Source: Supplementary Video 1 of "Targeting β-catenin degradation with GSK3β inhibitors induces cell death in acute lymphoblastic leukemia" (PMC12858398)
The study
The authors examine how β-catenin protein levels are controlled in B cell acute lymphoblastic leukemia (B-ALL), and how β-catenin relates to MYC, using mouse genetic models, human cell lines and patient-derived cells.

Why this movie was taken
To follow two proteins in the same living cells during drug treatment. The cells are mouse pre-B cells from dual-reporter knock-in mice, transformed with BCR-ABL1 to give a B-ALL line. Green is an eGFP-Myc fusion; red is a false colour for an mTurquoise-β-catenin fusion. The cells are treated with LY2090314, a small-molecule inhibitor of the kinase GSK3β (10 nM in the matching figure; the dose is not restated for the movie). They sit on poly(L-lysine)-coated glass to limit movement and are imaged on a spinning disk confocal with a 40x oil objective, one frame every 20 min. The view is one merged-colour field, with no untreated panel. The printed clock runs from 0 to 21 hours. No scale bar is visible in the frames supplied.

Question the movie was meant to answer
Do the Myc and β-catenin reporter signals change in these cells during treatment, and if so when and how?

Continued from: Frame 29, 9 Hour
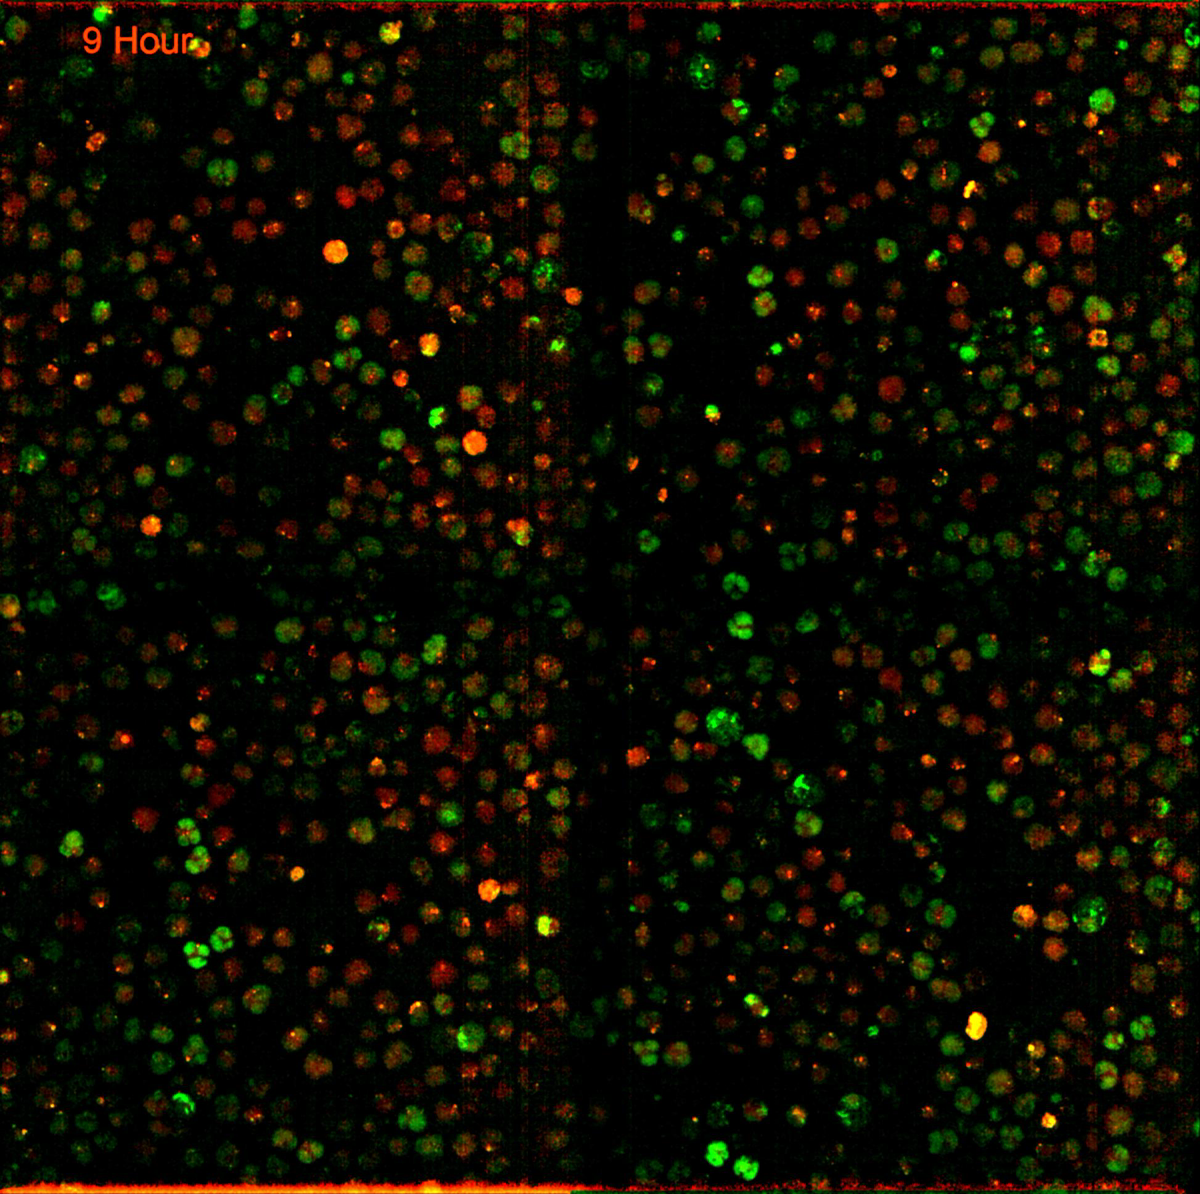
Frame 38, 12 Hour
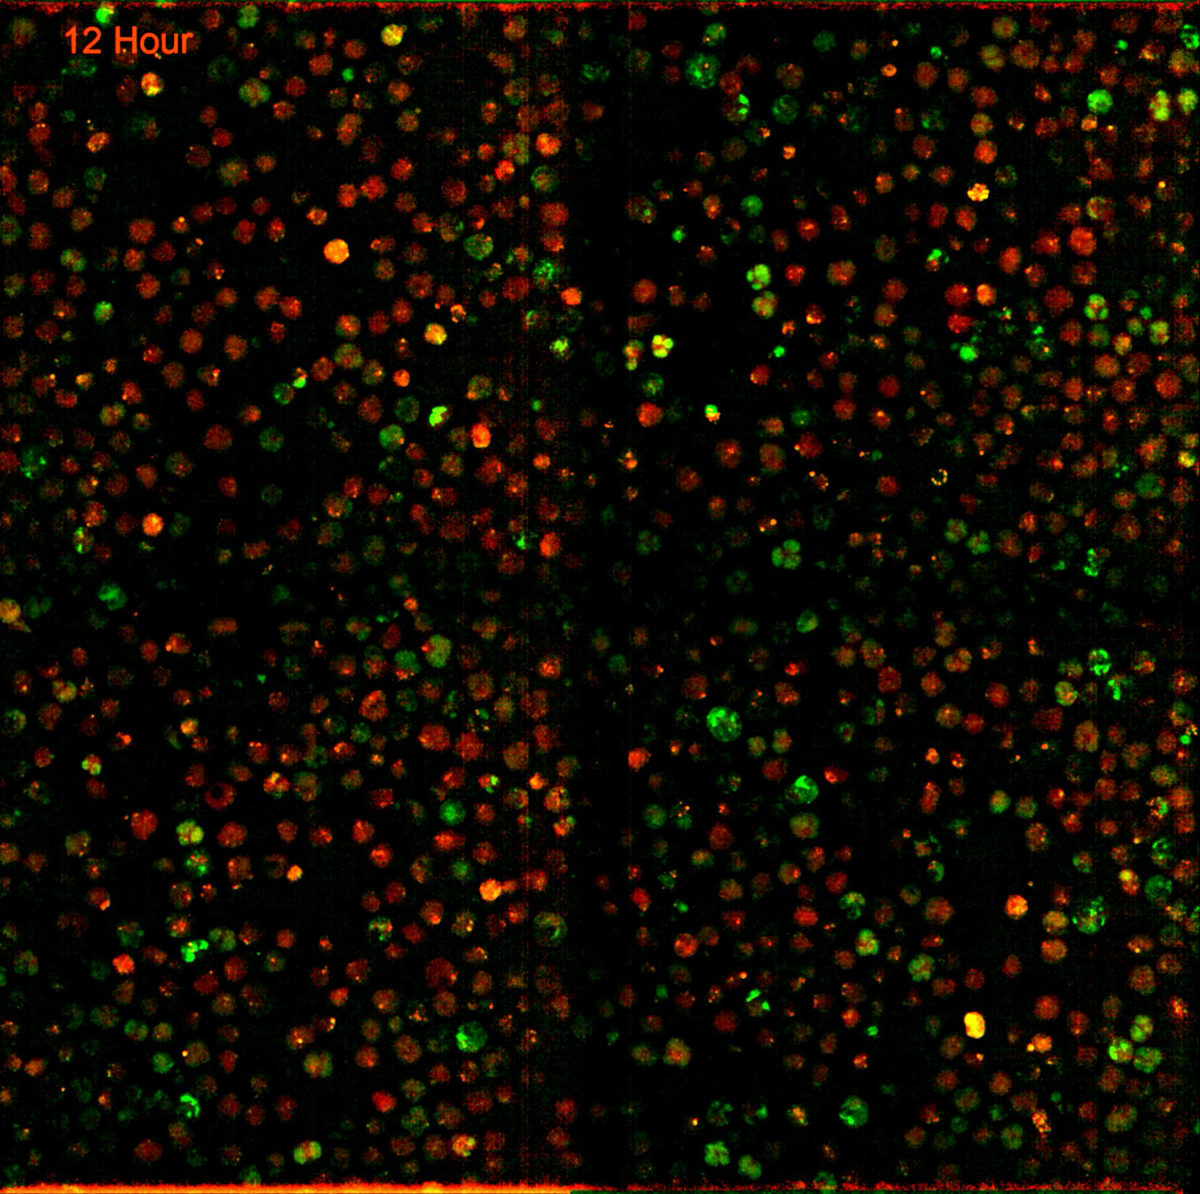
The leukemia population has moved past the crossover into a mostly β-catenin-high, Myc-low state. mTurquoise-β-catenin keeps building steadily, by about a third over the interval, and dominates most cell bodies, so destruction remains blocked while synthesis continues. The gain is weaker in the dim central bands, where detection is uneven. Whether β-catenin enters nuclei cannot be resolved here.

The typical cell's eGFP-Myc is already low and now changes little, so the main decline is over; what still fades is the bright minority, which halves. A few bright, lobed nuclei near the field centre dim within about an hour. Such speed suits a short-lived protein whose synthesis has stopped, although focus drift could contribute. Repression by β-catenin remains the leading guess, not proven by this order.

Some remaining Myc-bright cells are probably dying: they compact, brighten in both channels within about 20 minutes, and at least one then swells and breaks into bright fragments, as in apoptosis followed by lysis. Some intact cells still hold both proteins, and I see no clear division.

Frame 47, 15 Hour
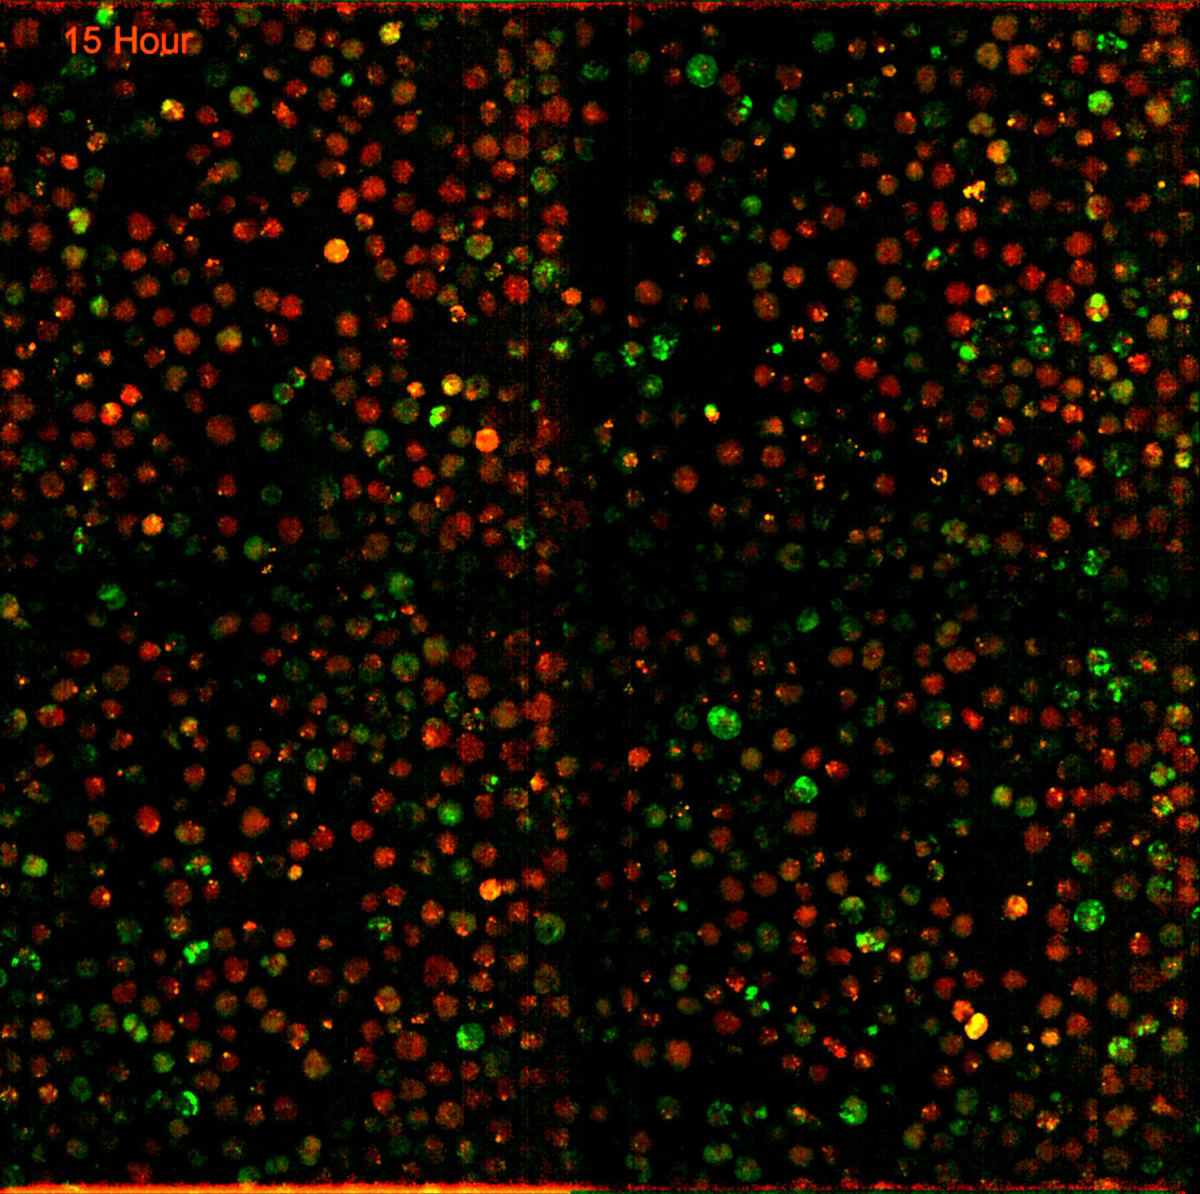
The leukemia cells consolidate the β-catenin-high, Myc-low state. Diffuse mTurquoise-β-catenin ends modestly higher, by about 15%, then changes little; the apparent step around 13 to 14 hours is partly recovery from a one-frame drop just after 12 hours that is probably optical. Protein whose destruction is blocked should level off once synthesis is balanced by residual turnover and dilution, so the population may be nearing that plateau, though a detection limit could look similar.

Most of the few remaining intact, lobed Myc-bright nuclei lose eGFP-Myc, so late cells are joining the switch, while the typical cell's Myc stays at its low level. Sustained low Myc argues that reduced synthesis, or continued GSK3β-independent turnover, now outweighs any stabilization. β-catenin-dependent repression remains likely but untested here.

Dying cells account for much of the remaining strong Myc-channel signal. Two neighbours above the field centre that had compacted with both signals bright swell over about two hours, lose β-catenin and become clumped bodies that keep eGFP. Such stationary, speckled cells are therefore poor evidence of escape from Myc loss. Some intact cells still carry both proteins. I see no clear division, but movement between frames could hide some.

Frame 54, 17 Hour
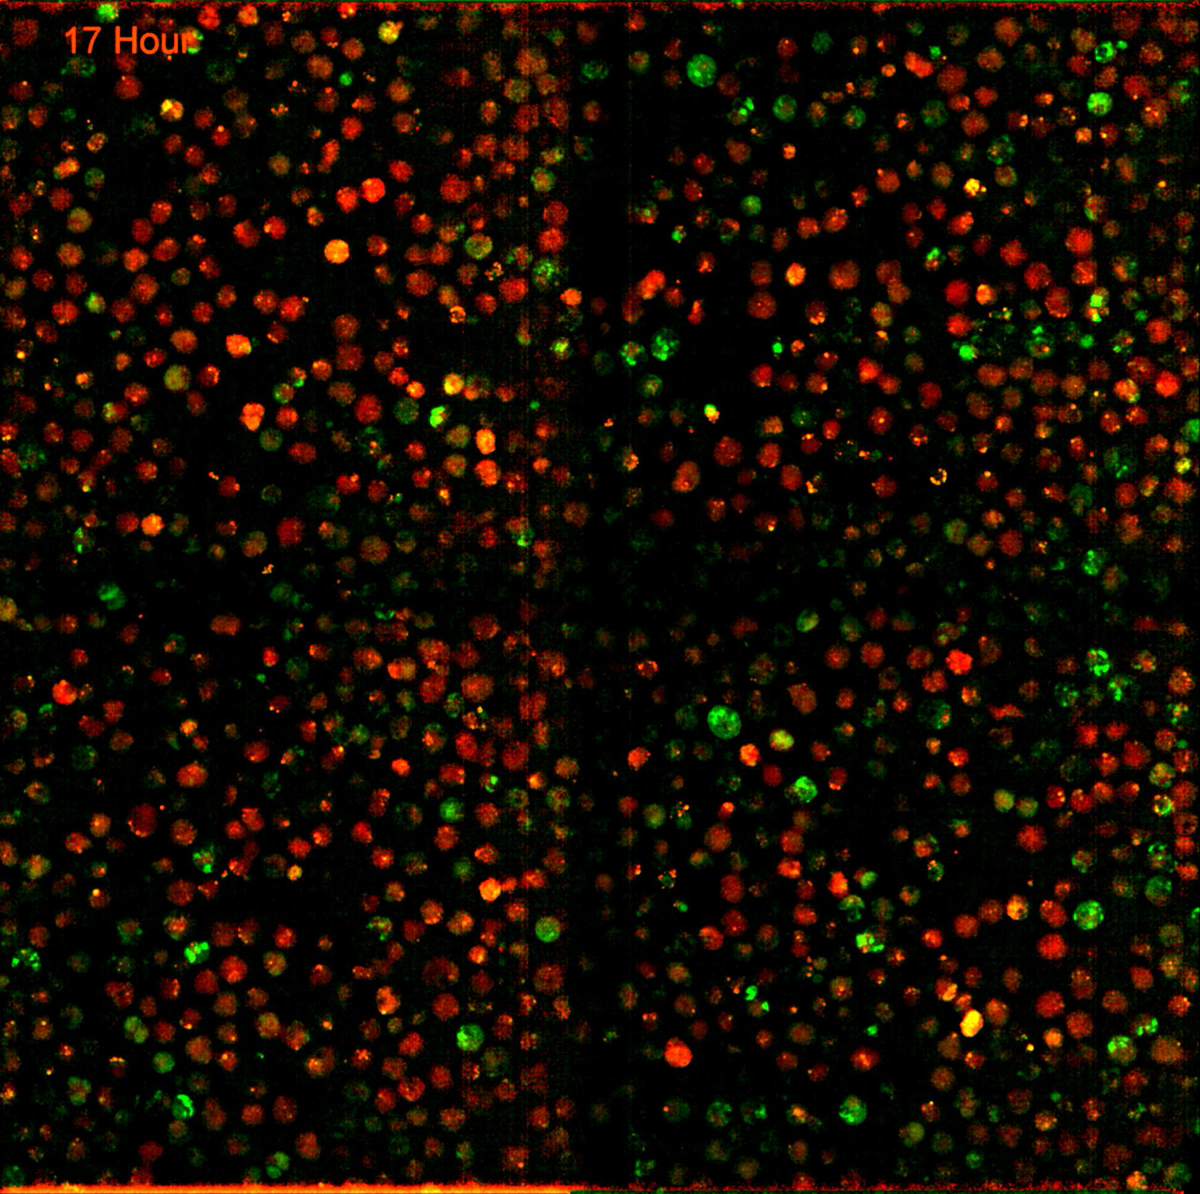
The leukemia cells keep accumulating β-catenin, so my suggestion at 15 hours that they were nearing a plateau was premature. Diffuse mTurquoise-β-catenin changes little at first, then strengthens from about 16 hours, and more cell bodies are brightly filled by 17 hours. Synthesis therefore still exceeds residual turnover and dilution. A detection or focus change could exaggerate the step, but the persistent Myc-bright cells do not brighten in parallel.

eGFP-Myc stays low in most intact cells. With β-catenin still rising, continued low Myc fits sustained repression, without proving it. The steadiest Myc-channel signal remains in the stationary, enlarged or speckled cells.

The switch has not stopped proliferation completely. Left of centre, a β-catenin-high, Myc-low cell enlarges, dims evenly as it rounds, and is followed by two daughters; toward the upper left, a cell carrying both proteins does the same. Other cells probably die: several abruptly brighten in β-catenin and become lobed, then round up, and some fade within about an hour. Their brightening probably reflects compaction or blebbing rather than extra stabilization.

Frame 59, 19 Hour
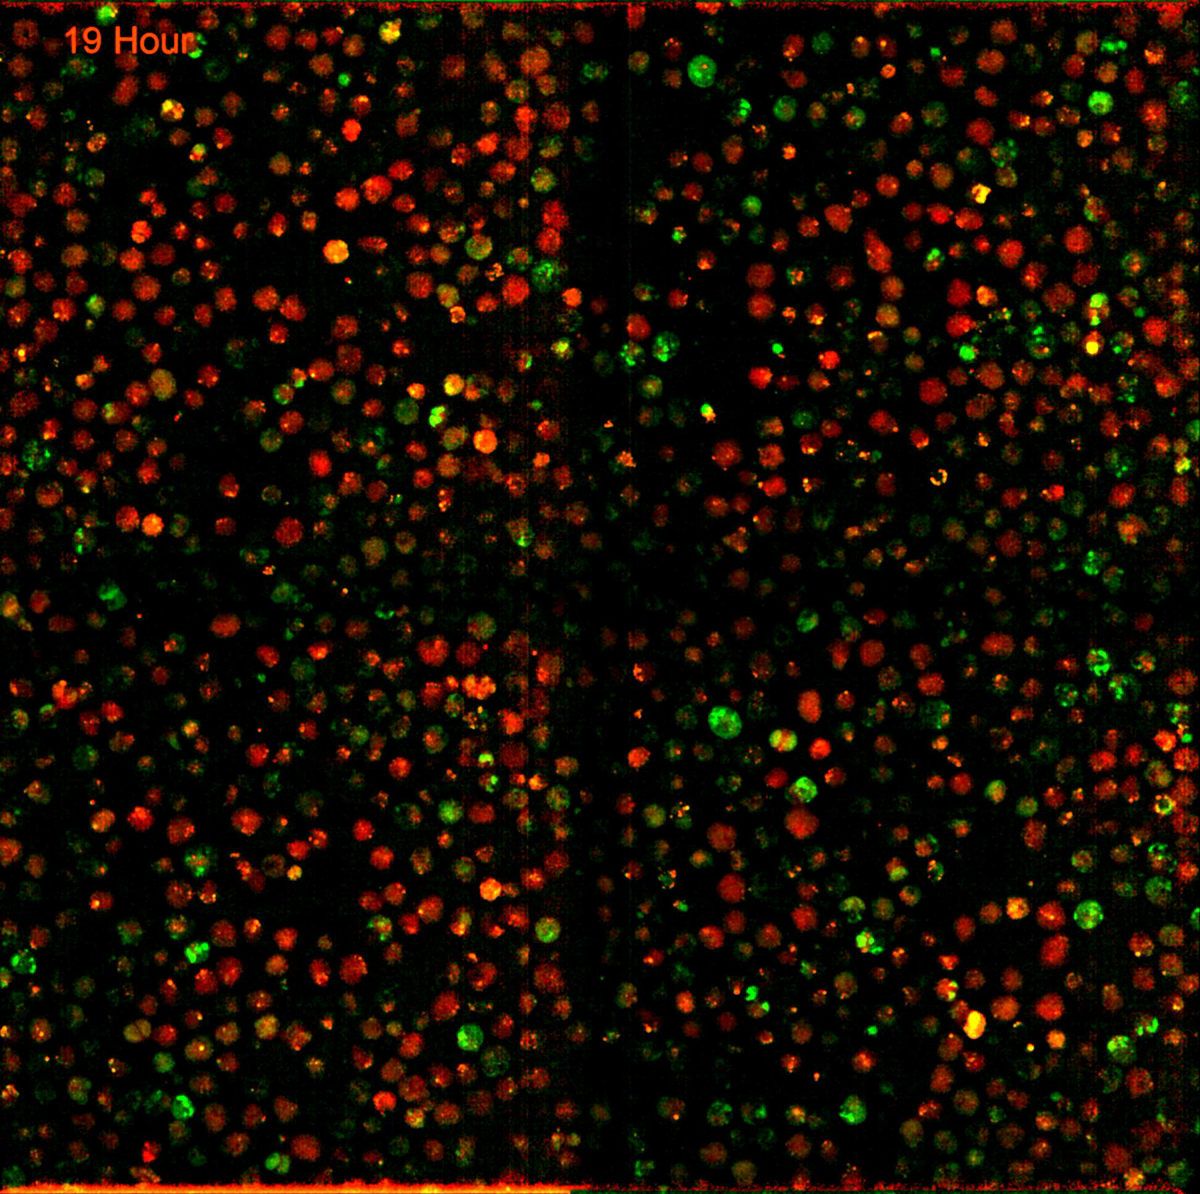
The leukemia cells hold the β-catenin-high, Myc-low state, with no further population-wide step. Diffuse mTurquoise-β-catenin fluctuates slightly between frames but ends close to its 17-hour level, so the late gain has slowed or stopped. Synthesis may now nearly match residual turnover and dilution, though after my premature plateau call at 15 hours, two hours is too short to be sure. eGFP-Myc remains low in most intact cells, so its short-lived pool is not being rebuilt despite GSK3β inhibition. Some intact cells still carry both proteins.

Some cells are dying. At the upper left and below the field centre, cells that had turned lobed and β-catenin-bright collapse within about an hour, losing β-catenin and leaving dim remnants in place. This supports blebbing as one cause of the lobed shapes at 17 hours, and such brightening partly reflects compaction rather than extra stabilization. The remnant at the upper left swells and keeps only faint, patchy Myc-channel signal, a route by which dead cells can look Myc-positive.

Division also continues: a large, rounded β-catenin-high cell toward the left of the field splits into two cells within 20 minutes, so high β-catenin and low Myc do not prevent mitosis in every cell.

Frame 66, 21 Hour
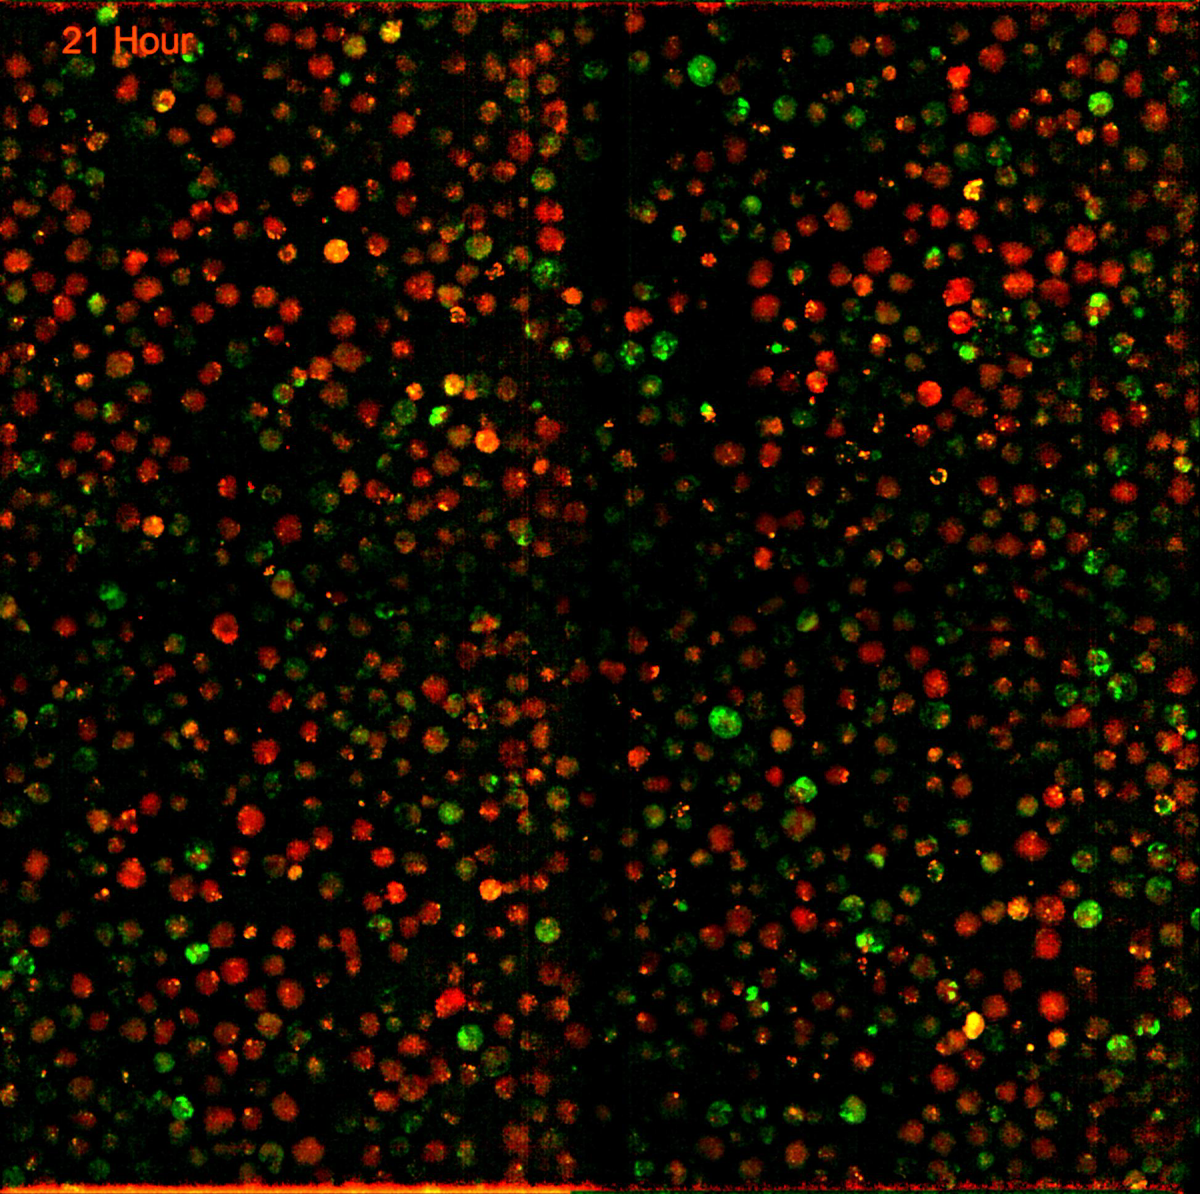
The leukemia cells end the recording in a largely sustained β-catenin-high, Myc-low state. Diffuse mTurquoise-β-catenin shows no clear population-wide gain beyond frame-to-frame fluctuation, so four hours without a clear step now make a balance between synthesis and residual loss more plausible. eGFP-Myc does not recover in most intact cells, so the early rise was transient and prolonged GSK3β inhibition does not keep Myc high here. The order, with Myc falling as β-catenin accumulates, fits β-catenin-dependent repression, but this movie cannot separate that from other GSK3β targets or culture effects.

The response remains uneven: some intact cells still carry both proteins, and the large speckled Myc-positive cells stay put. Death continues, as lobed β-catenin-bright cells left of centre and near the left edge disperse, leaving small fragments. One β-catenin-bright cell above the field centre keeps a dark core inside a bright shell for about an hour, then collapses to a small remnant. That is long for an unperturbed mitosis and ends in no daughters, so it is more likely a dying cell or an arrested mitosis. I see no convincing daughter pair in these last two hours, but movement could hide some.

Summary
In other cells, GSK3β marks β-catenin for proteasomal destruction and phosphorylates Myc at T58 for FBXW7-dependent turnover, so the inhibitor could stabilize both. The leukemia cells start with eGFP-Myc in lobed nuclei and β-catenin mostly limited to faint puncta. Myc dips within the first hour, partly for optical reasons, then climbs to a peak at 3 to 4 hours, about 15% above the starting field average and mainly in a bright minority. Faint diffuse β-catenin appears as Myc peaks, before it falls. Between 4 and 9 hours β-catenin builds while Myc fades, and the population crosses over, cell by cell rather than in step. By 12 hours most cells are β-catenin-high and Myc-low. β-catenin rises more slowly to about 17 hours, roughly fourfold over its early level in display intensity, then shows no clear further gain, as if synthesis nears balance with loss. Myc does not recover, so its production has probably fallen enough to outweigh any stabilization. Divisions are frequent to 9 hours, and a few β-catenin-positive cells still divide around 17 hours. Probably dying cells appear throughout and become more evident from 12 hours.

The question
Yes, both reporters change, in opposite directions after an early Myc rise. β-catenin rises visibly from about 3 to 4 hours, becomes the stronger displayed signal in half of cells by about 7 and in over four fifths by 17. Myc peaks at 3 to 4 hours and declines mainly between 4 and 9; afterwards only the bright minority keeps fading. The 0, 4, 9, 17 and 21 hour frames show this.

The movie answers when and how the signals change fairly clearly at population level, but cause only partly. Inert bodies bright in both channels hold nearly steady from about 4 hours, so a general detection loss does not explain the Myc fall, though eGFP could bleach differently. Without untreated cells, the movie cannot assign every change to the drug or show that β-catenin represses Myc. In Burkitt lymphoma cells, β-catenin instead activates MYC transcription (PMC8875111), so the opposite relation suggested here depends on cell type or on another GSK3β target. Display scaling, uneven detection and cell movement limit exact crossover and single-cell timing.

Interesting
First, the Myc rise precedes clear β-catenin gain. It could be direct Myc stabilization before synthesis falls. Confidence is moderate to low, because it follows a dip of partly optical origin, and plating recovery could contribute. Test with vehicle controls, a T58A Myc reporter and nascent Myc RNA.

Second, large, speckled, stationary cells keep strong Myc-channel signal to 21 hours. Several can be followed from compact, very bright cells that swell over one to two hours; one near the field centre does so between 2 and 5 hours, and a pair after 12 hours loses β-catenin as it swells. I am fairly confident that they are injured or dying cells retaining eGFP rather than cells that escape Myc loss. Test with viability and DNA dyes, plus reporter-negative cells.

Third, at least three cells with clear β-catenin divide around 17 hours, two of them with little visible Myc, while other β-catenin-bright cells bleb and collapse. High β-catenin may therefore kill some cells without blocking the cycle in all. In melanoma cells, death caused by this inhibitor requires β-catenin (PMC4411090). Confidence in the divisions is good, but a link between β-catenin and death is only a guess here. Test by following lineages with a caspase reporter and by removing β-catenin.

